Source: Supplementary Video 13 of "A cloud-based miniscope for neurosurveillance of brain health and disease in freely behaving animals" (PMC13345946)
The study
The authors built a head-mounted miniscope (<3.5 g) that images fluorescence, haemoglobin absorption and laser speckle over the same ~3 × 3 mm field of mouse brain for a day or longer in freely behaving animals.

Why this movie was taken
It belongs to the brain tumour experiments. Mouse M6 (adult female C57BL/6J) had GL261-GFP mouse glioma cells injected into the brain under a cranial window; this is one small region during the early 'tumour initiation' phase (days 1-4 after inoculation). Left (a): tumour cells green (GFP fluorescence), blood vessels purple (inverted intrinsic-signal image, where haemoglobin absorbs green light). Right (b): cerebral blood flow map of the same region, computed from laser speckle contrast, arbitrary units, pseudocoloured apparently from blue (low) to red (high). The clock in each panel runs from 01:00 to 24:00 h; many file frames are repeats. Scale bar 100 µm.

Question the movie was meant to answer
Over a day, where are the tumour cells relative to the existing vessels, and does blood flow in those vessels change or stay steady?

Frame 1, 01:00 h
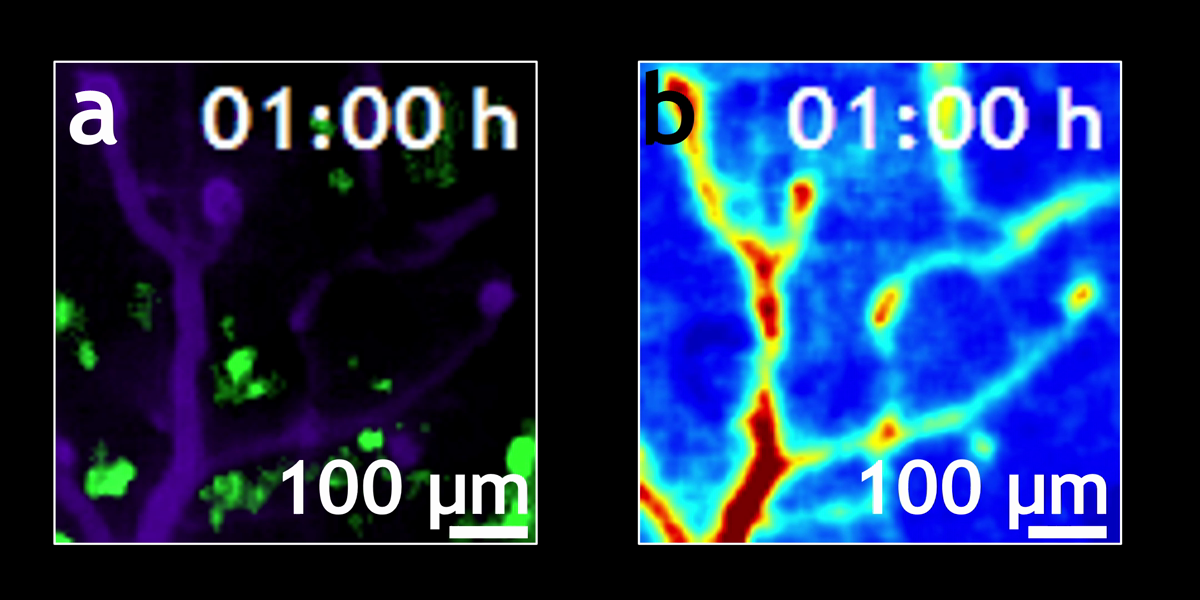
GL261-GFP glioma cells have been seeded into a cortex that still relies on its existing vessels, and the frame catches them as scattered clumps before any continuous tumour mass has formed. The brightest clumps span several tens of micrometres, so each probably holds several cells; the dimmer, ragged ones may be sparser or deeper. Most lie in the tissue between vessels, though some sit close to the main trunk and its side branch, and none forms an evident sleeve along a vessel.

The vessels form a branching surface network whose trunk, about 40 µm wide, joins finer branches. Several branches end in rounded spots that are probably vessels turning down into or rising from the cortex. The tree could be a draining venule, but one frame does not give flow direction.

Moving red cells blur laser speckle, so the flow map shows that these vessels are perfused: strongest in the lower trunk, weaker in thin branches and lowest in the tissue between, where capillaries are unresolved. Flow signal dips along one trunk segment that keeps its width in the haemoglobin image, which argues against a constriction there.

Early gliomas in other studies can co-opt host vessels before inducing new ones. The day ahead tests whether these clumps shift relative to vessels, and whether perfusion holds.

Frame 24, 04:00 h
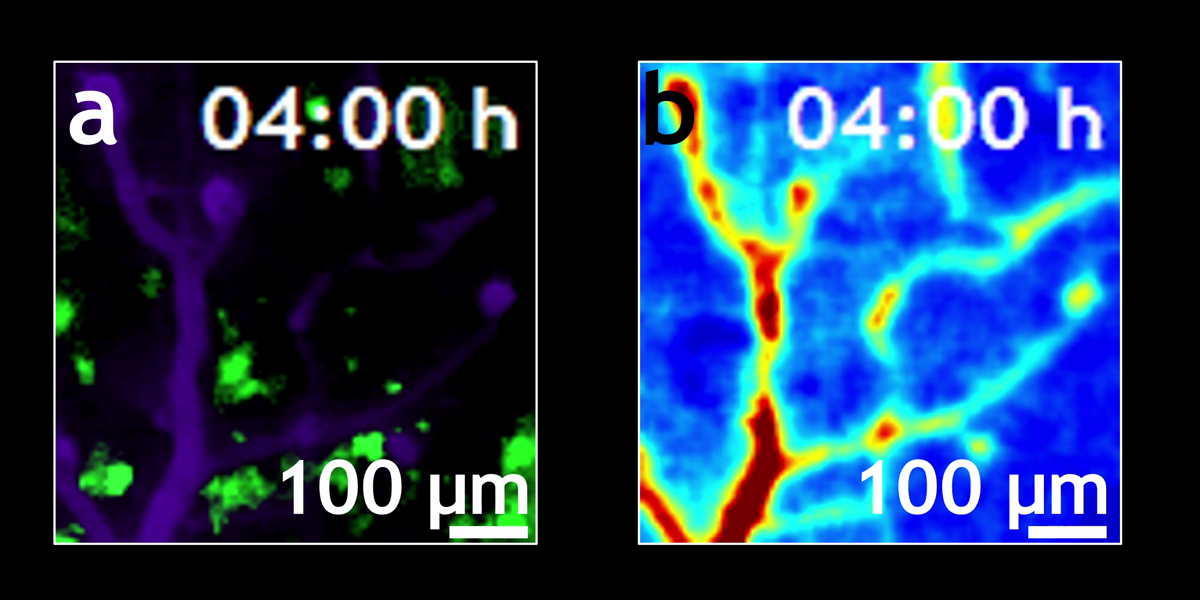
The glioma cells are rearranging within hours while the vessels that supply them stay put. A dim clump beside the main trunk, drawn out at 01:00, is compact by 03:00. Its leading edge lies roughly 15 µm further along the vessel and slightly closer to it, and it holds there at 04:00. Several micrometres per hour fits crawling glioma cells, although some cells fading or changing depth would look similar. The clump on the side branch spreads over the vessel's edge, and faint GFP emerges in tissue left of the trunk from 02:00. Since the lower-left clump mainly changes shape, uniform brightening of the whole image is unlikely; cells moving into focus or gaining GFP could explain the new patches better than division within three hours.

The haemoglobin-defined network keeps its layout and calibre, and the trunk's flow pattern, including its dip, persists. Two presumed penetrating vessels away from the trunk give somewhat weaker flow signals, perhaps ordinary variation. No vessel sprouting is visible, so these cells still appear to depend on host perfusion.

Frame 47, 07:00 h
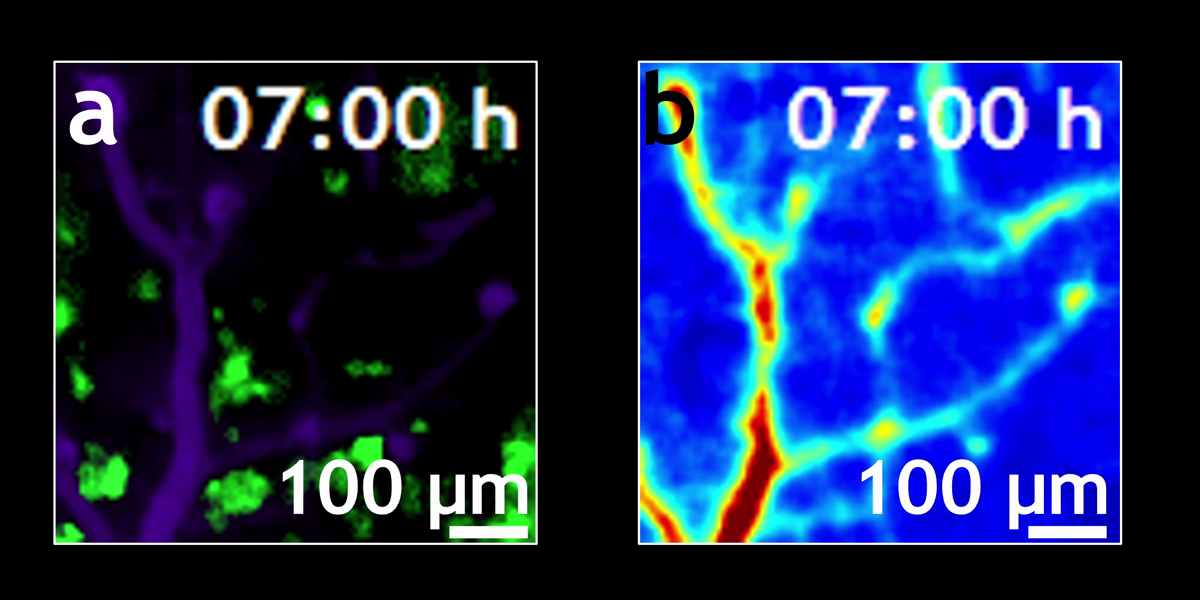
The existing vessels carry a swing in blood flow without changing their layout, while the glioma cells keep rearranging at their own pace. The flow signal rises through 06:00 h, most clearly in the tissue between vessels, then by 07:00 falls below its 04:00 level across tissue and most vessels. A wide-field recording of the same mouse and day (Supplementary Video 14) shows the same swing in tumour-poor cortex, so behavioural state, neural activity or systemic circulation is a likelier source than the tumour, though animal movement also blurs speckle. The trunk keeps its width and its flow dip, so narrowing of the trunk does not explain the fall. The presumed penetrating vessel on the fork's right arm responds most: its haemoglobin-rich spot shrinks by nearly half and its flow drops by about a third, perhaps through local constriction or less blood filling.

A small glioma clump left of the trunk shifts nearly 20 µm away from the fork over three hours, consistent with crawling. The clump right of the trunk extends a ragged arm along it. A small clump near the side branch fades out by 06:00, and a new GFP patch appears by 07:00 about 40 µm away in avascular-looking tissue. That is far to crawl so quickly, so different cells gathering or changing depth are likelier than one clump moving.

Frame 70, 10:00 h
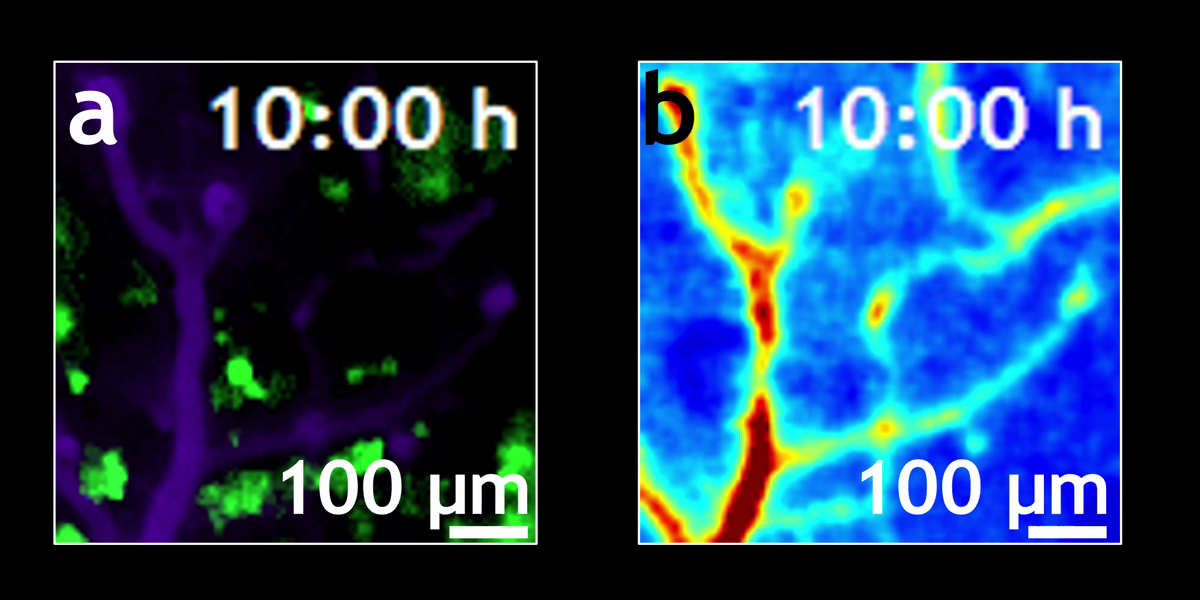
The existing vessels recover their flow without being rebuilt. The low seen at 07:00 persists at 08:00, then flow signal climbs across tissue and most vessels by 09:00 and eases slightly at 10:00. A reversible, field-wide swing fits a change in arousal, neural activity or systemic circulation better than tumour action, though movement could contribute. The trunk keeps its calibre and flow dip. An avascular-looking patch left of the trunk rises roughly in proportion to its surroundings but stays the lowest part of the field. The penetrating vessel on the fork's right arm regains its haemoglobin spot and most of its flow by 09:00, so its earlier loss was transient, consistent with reversible tone or blood filling.

Dim GFP fades across several clumps through 09:00 and returns by 10:00. The arm along the trunk vanishes and reappears in place, so I would no longer read it as crawling. The bright clump beside it becomes more compact, and the patch between vessels tilts and lengthens, probably real rearrangement. No vascular sprouting is visible.

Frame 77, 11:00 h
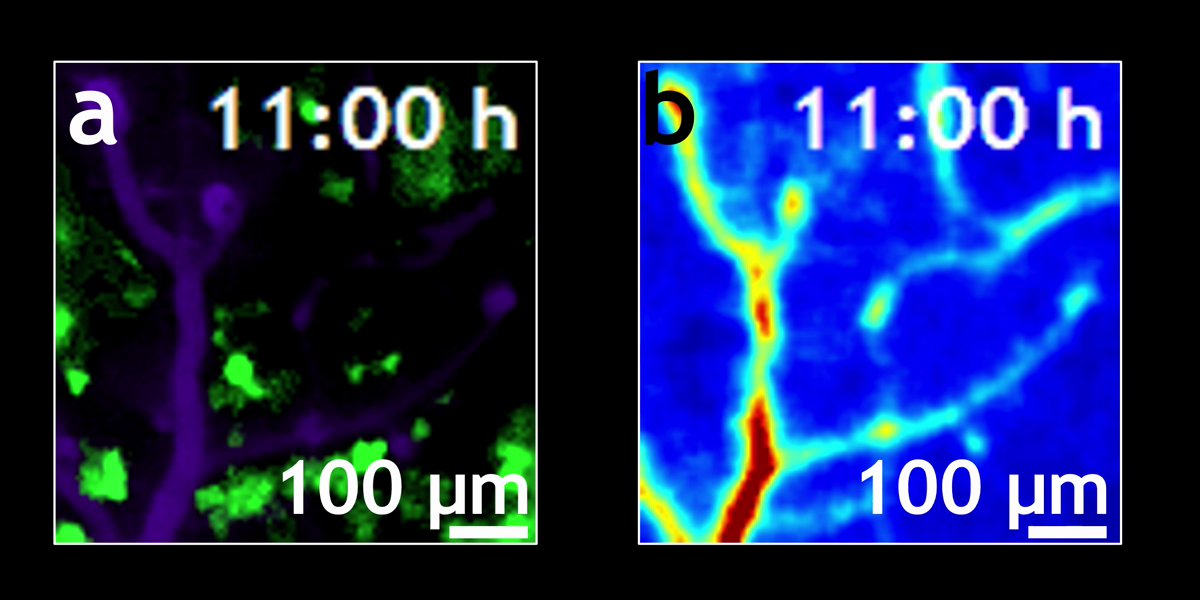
Perfusion drops again within an hour while the vessels stay open and in place. Flow signal falls in the tissue and in most branches, and the fine connection below the central penetrating vessel nearly disappears from both maps. The trunk keeps its calibre and its lower stretch still carries the strongest signal. A second field-wide fall makes a recurring change in behavioural state or systemic circulation more likely than tumour action, though animal movement could contribute.

Dim GFP does the opposite, spreading left of the trunk and in the upper-right patch, whereas the brightest clumps hold position. Since 09:00, dim GFP has strengthened as flow has fallen. Haemoglobin absorbs at GFP wavelengths, so lower blood volume could in principle unmask faint cells. In the same mouse's wide-field fluorescence (Supplementary Video 14), however, those patches brighten little or not at all this hour, so much of the spread probably arises when the two signals are combined for display. Hourly spread is therefore poor evidence of invasion. The elongated patch between vessels now looks like two pieces, perhaps cells separating.

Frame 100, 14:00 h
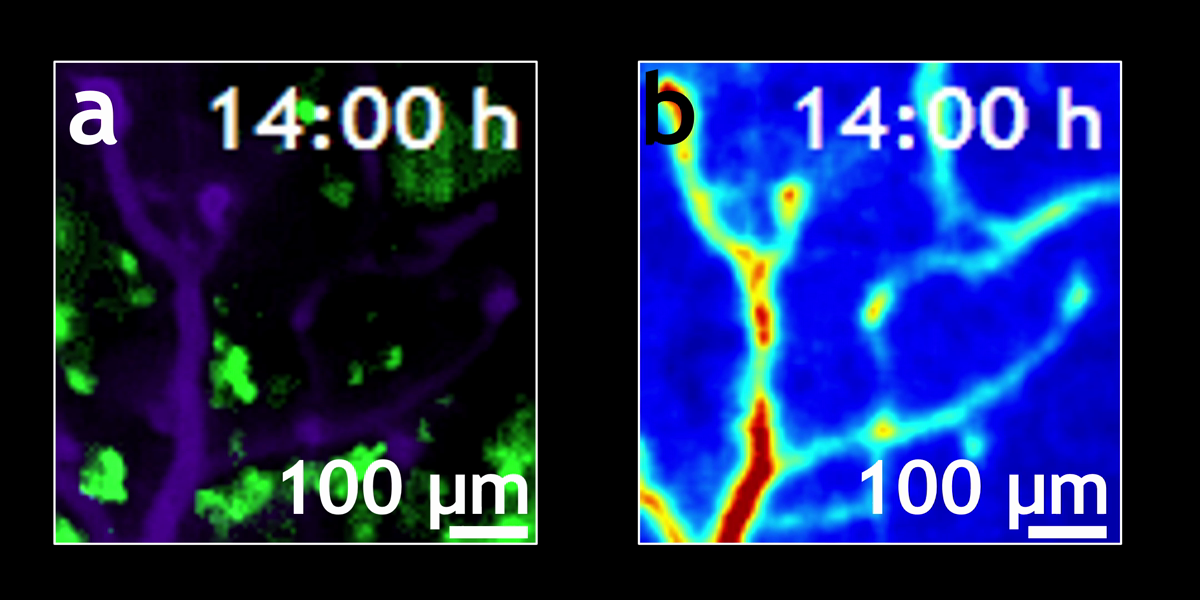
The glioma cells keep reorganising around vessels that are neither remodelled nor shut down. Left of the trunk, a faint GFP streak near the fork brightens at 12:00, becomes a compact clump by 13:00 and persists at 14:00. Because neighbouring dim tissue does not brighten to match, cells gathering or rising into focus is likelier than a field-wide optical change. The bright clump right of the trunk elongates along it and develops ragged edges, while faint fragments nearby fade; this fits spreading or crawling cells, but does not show attachment to the vessel. The patch between vessels remains two pieces, supporting separation.

Tissue flow signal rises at 12:00, then falls again to a new low by 14:00, yet dim GFP left of the trunk largely persists, a further sign that blood volume does not set how much of it shows. The fine connection below the central penetrating vessel returns clearly in the haemoglobin map by 14:00 but only faintly in the flow map, so it refills without a matching rise in perfusion. The haemoglobin spot on the fork's right arm shrinks through 13:00 and recovers at 14:00 while its flow holds, so spot size alone is a poor guide to perfusion.

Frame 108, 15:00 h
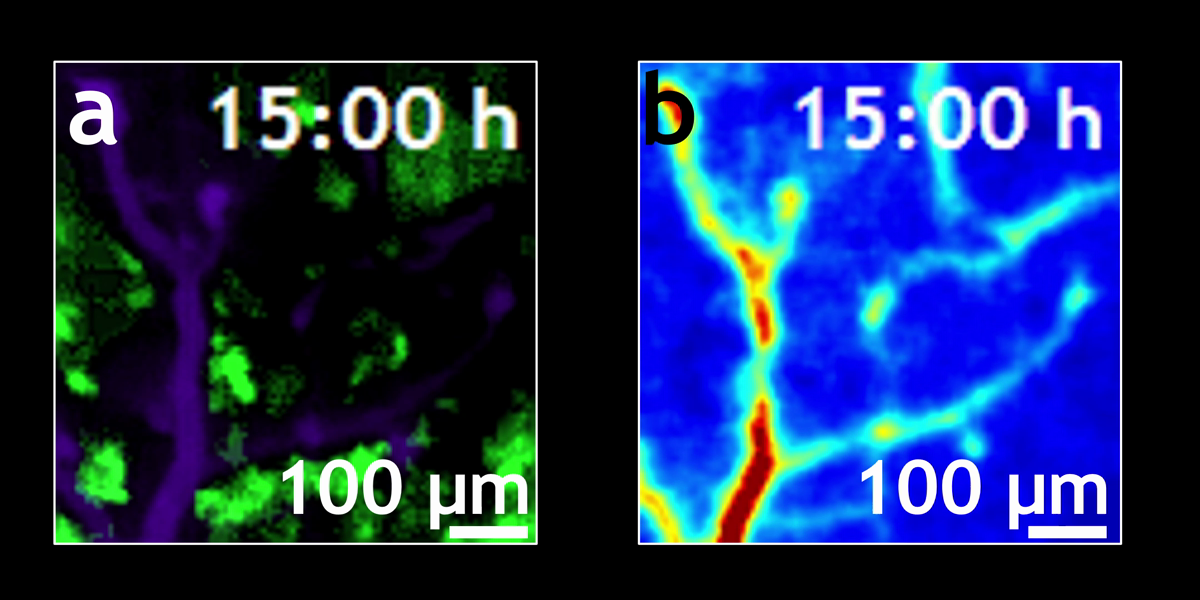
The finer vessels seem to hold less blood at 15:00 h, while the trunk keeps its calibre, its flow dip and its strong lower flow. Haemoglobin signal fades in the upper arc and in the fine connection below the central penetrating vessel. Flow signal weakens in that vessel and in the fork's right arm, but edges up in the surrounding tissue from its 14:00 low, so this is not a general fall in perfusion like that at 11:00. It probably reflects reversible vascular tone or filling rather than vessel loss.

Dim GFP appears at once beside the trunk, in the upper patches and between vessels, while the bright clumps barely move. So many glioma cells are unlikely to have migrated or divided in step within an hour. The same mouse's wide-field fluorescence (Supplementary Video 14) does not brighten in these places and even dips slightly, so neither new cells nor unmasking by lower blood volume is supported; the spread probably comes from how the blood and GFP signals are combined. Dim GFP now arches between the two pieces of the elongated patch, so my reading of them as separating cells looks less secure.

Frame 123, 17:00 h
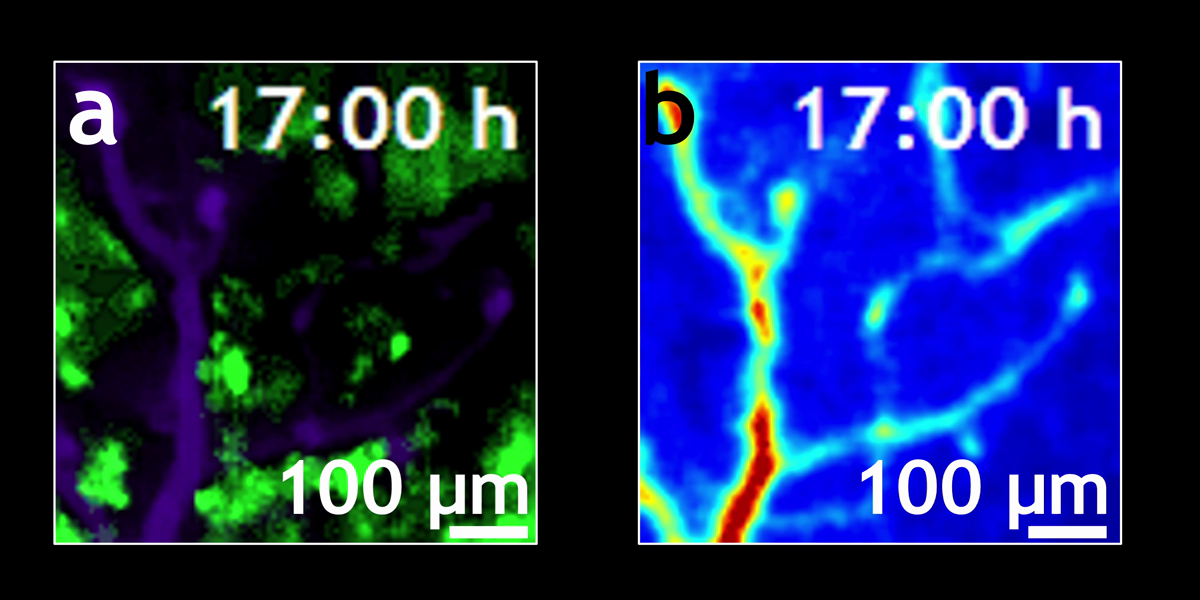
One glioma clump right of the trunk now reaches the vessel's edge. Its side facing the trunk pushes outward at 16:00 h and forms a distinct lobe touching or overlapping the trunk by 17:00, while the bright core stays put. Growth at one place over two successive hours fits cells extending or crawling toward the vessel; in other intravital work GL261 cells move along existing vessels [PMC7012982], but a flat projection cannot show attachment here. Trunk calibre and flow beside the lobe do not visibly change, so any contact does not yet compress the vessel.

Dim GFP spreads further left of the trunk and between vessels at 17:00. The same mouse's wide-field fluorescence (Supplementary Video 14) also steps up this hour, but it does so in tumour-poor cortex too, so much of the spread is a field-wide rise in green signal rather than invasion. The fine connection below the central penetrating vessel regains some haemoglobin signal, so it had not been lost, although its flow signal stays faint. Flow eases near the fork and in surrounding tissue, within the day's earlier swings.

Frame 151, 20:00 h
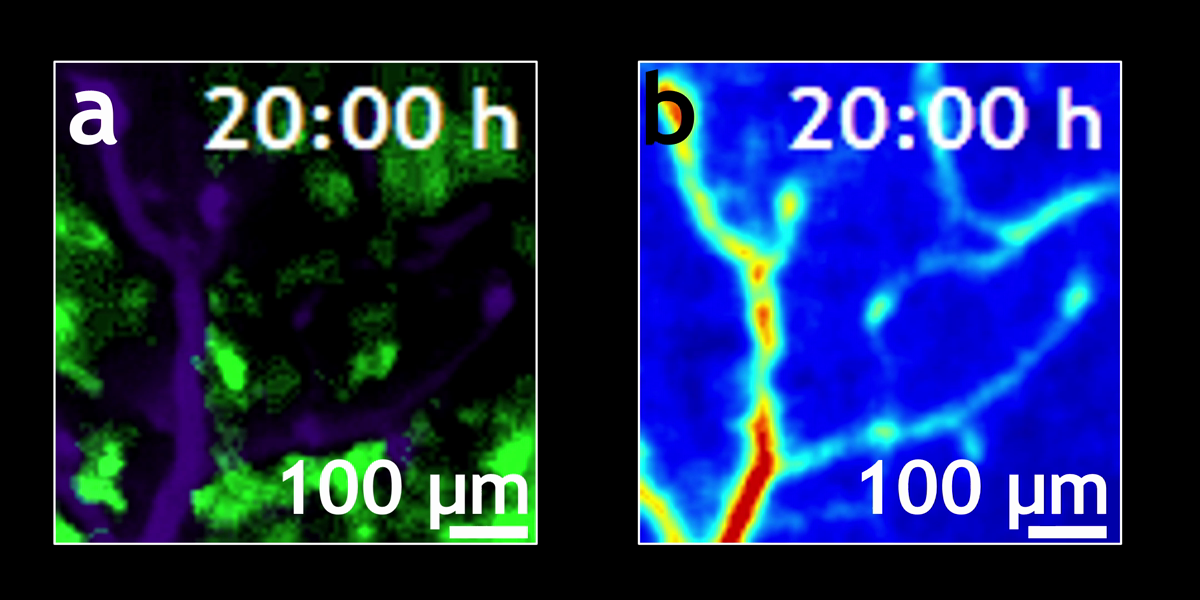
Glioma cells that reached the trunk now separate from their clump and lie over the vessel. The lobe narrows at 18:00 h, and by 19:00 and 20:00 it is a small patch of GFP on the trunk itself, nearly cut off from the clump. It looks dimmer by 20:00, but the same mouse's wide-field fluorescence (Supplementary Video 14) shows a bright body holding its strength there, so the haemoglobin display probably hides it and the cells have not withdrawn. They could lie above, below or on the vessel wall. Trunk calibre and the flow dip hold. The clump's bright core meanwhile joins the fragment nearer the fork and lies obliquely beside the trunk.

The two pieces of the elongated patch between vessels stay apart at 18:00, then join by 19:00 into one oblique clump as the brighter piece loses its compact outline. Crawling or spreading cells would explain this, and the patch gains fluorescence, so my earlier reading of lasting separation looks wrong.

Flow and haemoglobin signal in fine branches rise at 18:00 as dim GFP shrinks, and by 19:00 both trends reverse; the wide-field fluorescence does not flicker to match, so these are unlikely to be cells coming and going.

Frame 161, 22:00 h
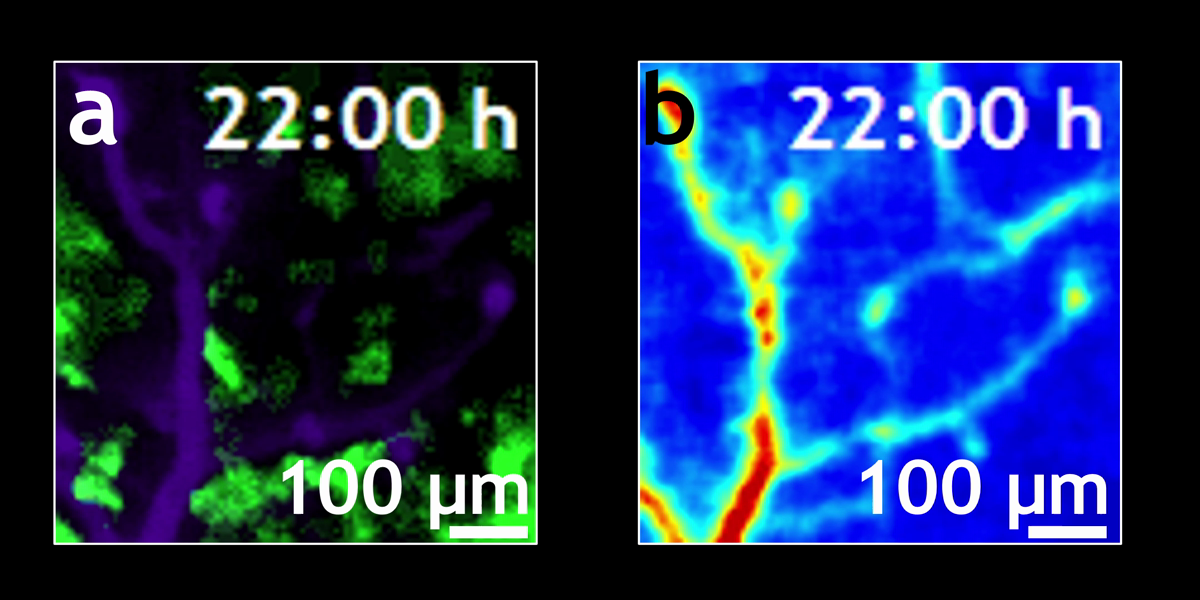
The host vessels refill and speed up their flow after a brief low, with no change in layout. Flow signal slips at 21:00 h, then by 22:00 rises across tissue and trunk and most clearly in the presumed penetrating vessels on the fork's right arm and at the far end of the side branch, whose haemoglobin spots also strengthen. A rise this widespread again suggests arousal state, neural activity or systemic circulation, although movement could add to it. The trunk keeps its calibre and its flow dip.

The cells that left the clump right of the trunk now lie farther across the vessel. At 21:00 only a thin sliver of GFP shows at mid-trunk, and by 22:00 none does; the same mouse's wide-field fluorescence (Supplementary Video 14) still shows the bright body there, so the display hides it under the haemoglobin signal. The clump itself stays slanted, with its upper tip at the vessel's edge at both 21:00 and 22:00. Flow beside it does not fall, and attachment is unproven.

Dim GFP between the vessels breaks into smaller fragments as blood signal rises, more probably an effect of combining the signals than cell loss.

